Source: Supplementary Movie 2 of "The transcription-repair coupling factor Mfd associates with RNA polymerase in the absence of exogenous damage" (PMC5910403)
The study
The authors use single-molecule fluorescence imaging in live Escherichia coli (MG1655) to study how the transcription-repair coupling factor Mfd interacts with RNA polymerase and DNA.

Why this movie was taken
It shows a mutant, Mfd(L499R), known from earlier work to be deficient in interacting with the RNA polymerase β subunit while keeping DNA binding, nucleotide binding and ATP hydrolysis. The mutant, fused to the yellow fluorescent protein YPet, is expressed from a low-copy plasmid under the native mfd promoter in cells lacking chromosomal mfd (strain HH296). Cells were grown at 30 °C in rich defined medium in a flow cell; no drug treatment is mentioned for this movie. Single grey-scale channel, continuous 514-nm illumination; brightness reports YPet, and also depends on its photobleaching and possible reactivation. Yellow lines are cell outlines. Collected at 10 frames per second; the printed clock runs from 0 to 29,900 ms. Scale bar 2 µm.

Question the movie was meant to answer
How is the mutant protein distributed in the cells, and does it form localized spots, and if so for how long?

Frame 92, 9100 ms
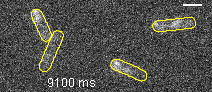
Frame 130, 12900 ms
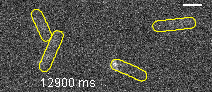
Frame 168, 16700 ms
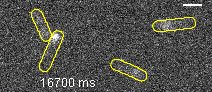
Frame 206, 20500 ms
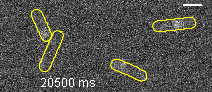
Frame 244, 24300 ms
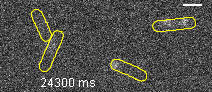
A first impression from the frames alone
One mutant molecule apparently locks in place for about half a second although its polymerase contact should be weakened. Seen: per my frame-by-frame notes, the spot wanders from 16,700 to 17,000 ms, then varies by only about 0.03 µm over five frames at fairly steady brightness, loosens at 17,600 ms and is lost. The contact sheet confirms the spot in the same end at 16,700 and 17,000 ms, but does not show the stop itself. Known: free Mfd is thought to be autoinhibited for DNA binding, and L499R weakens the polymerase β contact. Inference: the molecule briefly escaped autoinhibition onto DNA, met a lesion or unusual DNA structure, or made residual contact with polymerase. The change from wandering to stationary to loosening within one track makes a simple pole-trapping explanation less likely. It is a single event.

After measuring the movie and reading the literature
A mutant repair protein briefly stops moving
In one of four cells, a single spot of a bacterial repair protein that can no longer grip RNA polymerase held still for about half a second before it faded, which fits the brief contacts, probably with DNA, that the source paper already counted for this mutant.

Mfd normally finds stalled RNA polymerase and stays for many seconds. The L499R mutant lacks that grip, and most of its fluorescence roams the cell. The first reader noticed one spot that seemed to stop for half a second.

The stop is real, but it is one event, in one of four cells, one of 331 spot runs. The tests that would name its cause (an inert fusion, a DNA-binding mutant, a nucleoid marker) cannot be run on these movies. In the lower touching cell the spot wanders with steps of 0.13-0.28 µm, jumps 0.43 µm, then sits still for five frames, with a centroid spread of about 0.02 µm per axis, equal to the fit error. It then blurs, shifts 0.30 µm and fades. Bright spots elsewhere step a median 0.33 µm. Simulated free diffusion at 0.5 µm²/s or faster never gave such a stop, and rapid motion in a small pocket would need roughly 20-50 µm²/s. In the wild-type movie the same tracker finds stops of up to 8 frames.

Some measurements go the other way. Brightness varies nearly twofold. The spot is about 0.25 µm in sigma after correcting clipped display, against 0.16 µm for a bound wild-type focus. Slight defocus could explain this, yet a sharper spot appears in the same movie at frames 196-198, so several close emitters remain possible. A looser 2-px link adds a few three-frame runs, and an imitation of the published detector did not recover the whole stop. The fading is probably bleaching or blinking, with the shift before it suggesting release came first (inference).

The partner is unseen. The paper supplies the better evidence: it says this very movie shows transient interactions, and counts 0.2 sub-second foci per mutant cell, unchanged by rifampicin, and 0.11 lasting a second (Fig. 5c). The authors exclude weak contact with elongating polymerase and favour non-specific DNA binding during brief opening (Fig. 6a). Thus 'escape from autoinhibition onto DNA' agrees with the paper, 'residual polymerase contact' is disfavoured, and 'lesion' has no support. A later paper gives a few hundred milliseconds for polymerase-independent DNA contacts.

The published analysis rejects peaks wider than five pixels; this spot measures 5.2-6.0, so it may not be in their count. That needs the raw data.

Verdict: a genuine, single example of a behaviour already reported in the source paper.

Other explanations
1. Something other than DNA (sticking, small aggregate, UvrA partner, two or three neighbouring emitters): about 18%. Untested; no inert-fusion movie. For: width. Against: spot volume 5-9.5 thousand is ordinary for late bright spots (uncorrected median 6.5 thousand).
2. Residual contact with RNA polymerase, including promoter complexes: about 8%. Against: mutant foci do not fall with rifampicin. For: the authors keep initiation complexes open for wild type in rifampicin.
3. Rapid motion inside a small pocket, blurred to a fixed centre: about 5%. For: width, midline position. Against, now simulated: for a pocket of 0.2 µm SD the stillness (2D SD <=0.035 µm) was reached in 0 of 400 trials at D = 1, 2 or 5 µm²/s, 0.25% at 10, 3% at 20 and 18.5% at 50, so it needs a speed implausible for this fusion.
4. Chance slow steps of a mobile molecule: about 5%. Free diffusion at D = 0.02 µm²/s gives such a stop 3% of the time, but neighbouring steps of 0.13-0.43 µm argue for faster motion.
5. Lesion or unusual DNA structure: about 2%; no evidence either way.
6. Splice or duplicate frames: excluded. Stage drift was not measured separately; it would not produce stillness.

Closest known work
Nearest: PMC5910403 (source, opened): same mutant, same movie, same class of event, same preferred explanation. What is left as new is only the description of one track (duration, stillness, width). PMC7083905 (opened, passages): same group; Mfd without polymerase contact binds DNA non-specifically 'on the timescale of a few hundred milliseconds', and a 1.1 s population in another background may be the same; differs in strain and method. PMC7385628 (opened, passages): summarises in vitro evidence that Mfd makes excursions to an open form and translocates on naked DNA with limited processivity; not this mutant, not in cells. PMC9177983 and PMC7672476: search hits only, not opened.

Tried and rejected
Width as proof of tight binding: came out against, the spot is wider than a bound wild-type focus. Authors' detector at 10 SD: no peaks at all in frames 101-300 of Movie 2, 11 in Movie 1, so it is not a fair test on the stretched movie. The same detector at 6 SD did not report the event; at 4 SD, ignoring width, it linked only fragments of it (172-174) and found two other 4-frame runs (105, 195). The stop is therefore shown by Gaussian fitting, not by this detector. Global defocus as the cause of the width: only partly supported, since sharper spots exist in the same movie. Brightness as a molecule count: not cleanly quantised, so 'one molecule' is unproved. Fits in frames without a spot locked on to the printed clock (160-165 and most of 178-185) and were ignored.

